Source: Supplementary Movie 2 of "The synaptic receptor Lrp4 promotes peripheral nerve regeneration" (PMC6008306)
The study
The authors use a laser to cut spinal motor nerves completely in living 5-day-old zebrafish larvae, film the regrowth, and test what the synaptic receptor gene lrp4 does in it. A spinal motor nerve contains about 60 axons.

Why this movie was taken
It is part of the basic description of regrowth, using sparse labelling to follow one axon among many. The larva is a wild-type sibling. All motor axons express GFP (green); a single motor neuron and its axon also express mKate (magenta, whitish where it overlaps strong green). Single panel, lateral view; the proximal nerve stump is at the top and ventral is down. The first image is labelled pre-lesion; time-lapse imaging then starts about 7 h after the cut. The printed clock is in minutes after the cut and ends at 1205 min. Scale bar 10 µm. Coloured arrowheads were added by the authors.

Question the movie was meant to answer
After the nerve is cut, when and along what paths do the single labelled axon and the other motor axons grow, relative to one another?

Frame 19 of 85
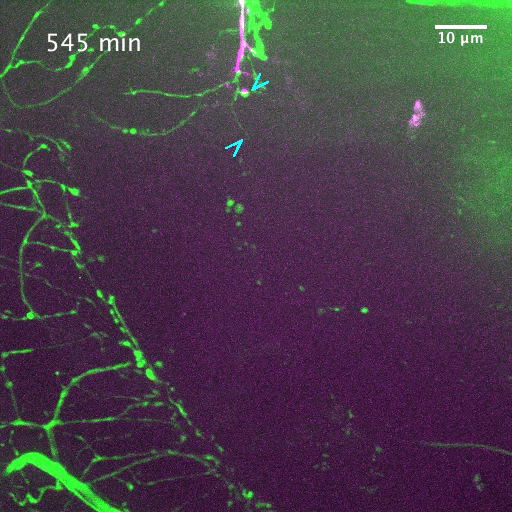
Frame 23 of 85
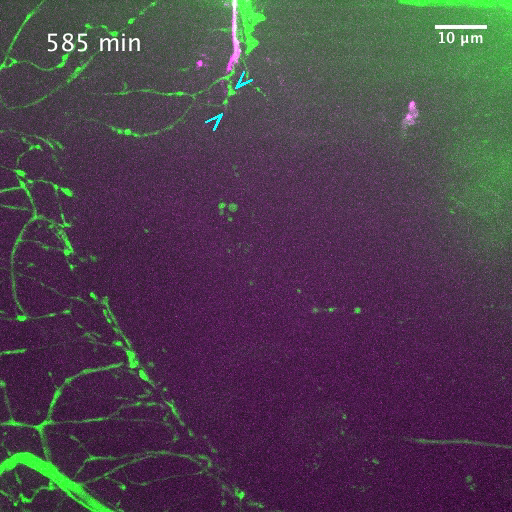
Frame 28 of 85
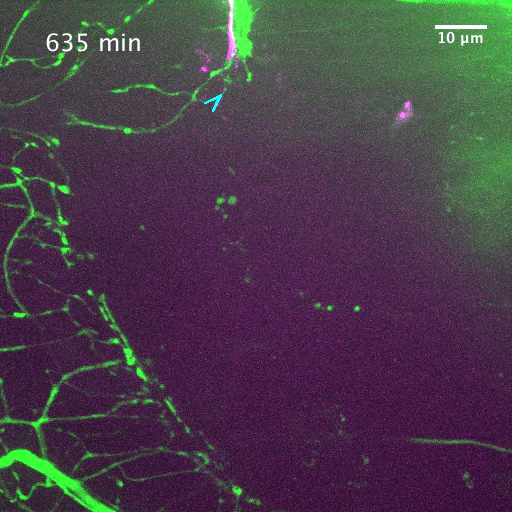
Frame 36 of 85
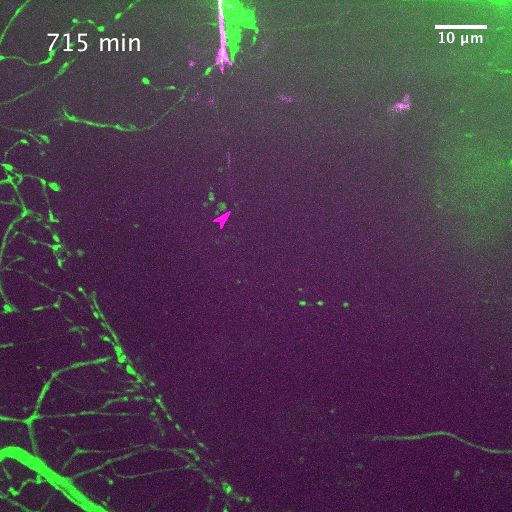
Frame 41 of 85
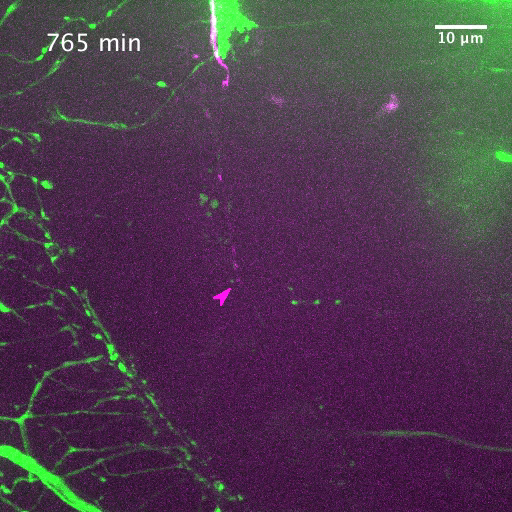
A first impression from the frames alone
The mKate axon takes over a heading as a GFP-dominant process fades from it. A process seen first only in GFP extends ventrally and draws back. A broken mKate strand and spot then appear on it from about 595-605 min, the GFP process thins, and by 705 min an mKate thread lies further along the same heading. The axon called the pioneer may thus have followed a failed scout, using its membrane or matrix trail. Alternatively, both read the same unlabelled substrate, or the early process was the labelled neuron's own branch with mKate below detection.

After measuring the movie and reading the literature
Pioneer nerve fibre takes an already probed route
In one cut fish motor nerve, the fibre named as the first to cross the gap grew along the same narrow corridor that a mainly green sprout had probed and left one to two hours before, but the movie cannot show whether the two were different fibres or whether one guided the other.

Three tests this claim needs cannot be settled here. Guidance needs a perturbation, depth needs z stacks, and identity rests on a colour ratio that overlaps. What follows is one event in one nerve.

After the cut, the stump sends out sprouts before one axon crosses; the source names that axon, marked by mKate, as the pioneer. In this movie a thin, mainly green sprout points ventrally at 475-485 and 545-565 min and is drawn back by 595-615 min. In 6 of 6 frames traced it runs parallel to the pioneer's later path, 0.7-0.9 µm to one side, and it is the only green sprout at that depth near the path. The pioneer moves sideways by as much, so one track and two adjacent tracks look alike.

Was the sprout another neuron? Probably, but less clearly than I first wrote. Measured alike, red over green is 0.24 in the sprout and 0.66 in the pioneer, yet one of nine sprout frames falls in the pioneer's range, and seven of nine carry more red than GFP-only axons do. A thin labelled companion would fit.

The mKate neuron was no late arrival. It is at the sprout's base at several frames from 475 min and along its proximal part in f19 and f21-26 (545-615 min). Arrowheads hide much of the next three frames. A stationary mKate spot then holds in 7 of 7 frames about 1 µm from the green tip's last position, and the pioneer thread passes near it. Green does not vanish: a faint strand stays through 715 min. "Takes over as it fades" should read "shares a corridor, then extends".

The cause is inferred. I favour a common substrate on the old nerve route at about 65%. In Movie 4, Schwann membranes lie below the gap before an axon enters and the axon then runs along them (by eye). Growth on the scout itself is about 15%.

No other movie opened (0 of 3) has one axon in a second colour. Movie 4 has an early ventral sprout in line with the later axon; Movie 1 does not show the sequence.

The paper reports retracting sprouts and, in most labelled cases, axons following earlier green ones; this nerve is its example of the reverse. Its Fig. 1 stills skip the interval. Leader change during gap crossing is known from the lateral line. What remains is a modest caution: the first axon across need not be the first to explore.

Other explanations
A. The mKate branch grew on the scout or what it left (~15%). For: mKate is on the process while it stands, and a thin GFP strand persists to f36. Against: ~0.8 µm offset, labelled neuron present at the base early, no perturbation, one event.
B. The early process was wholly or partly the labelled neuron's own thin branch (~30% for identity; compatible with the shared-substrate reading). For: 7 of 9 frames above bleed, overlapping ratios, mKate at its base from 475 min. Against: pooled ratio 0.24 against 0.66, and nearly pure-mKate sprouts from the same neuron (mKate 62-78, GFP ~0, f30-34). A GFP-only sprout with a thin labelled companion fits as well.
C. Two separate strands at different depths or coincidence (~10%): cannot be excluded without z stacks.
D. Artefact (low): drift was registered, red background is steady (75-83, f12-37), arrowheads masked. Video compression limits ratios on thin bright green lines.
E. The stationary mKate spot is debris: other static mKate debris exists nearby, so the spot alone proves little.

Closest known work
Nearest: PMC4214607 (opened by passages), zebrafish lateral line: a leading axon that met Schwann cells often stopped and another took the lead, so leaders and followers were hard to name. Same: change of leader while crossing a gap. Differs: sensory nerve, pause rather than retraction. Left as new: only a sub-micrometre overlap between a withdrawn sprout and the later pioneer in one motor nerve.
PMC6396928 (opened by passages): same motor nerve preparation, sprouts extend 3.54 and retract 1.08 times per 8 h; no second axon tracked on a probe's path in those passages.
PMC10464982 (opened by passages): fin motor axons grow along Schwann cells; mistargeted fascicles retract.
PMC7957880 (review, opened by passages): glia guide regrowth to the old path.
PMC6008306 (source, opened): pioneers and followers.

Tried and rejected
Debris versus lattice registration (agree within ~3.5 px to f31, up to ~7 px at f37). Red+blue path test (z=9.8 at f24) withdrawn because cyan arrowheads leak into blue; masked red used instead. A check's spot list at f15-28 is largely arrowheads and is not used. Single-frame shifted-path null too noisy (z 0.6-2.2). Pioneer ratio of 1.9 as comparator withdrawn after the like-for-like measure gave 0.66. In GFP pixels of f34-36 the late green strand has red at or below background, so it is not evidence for mKate replacing it.

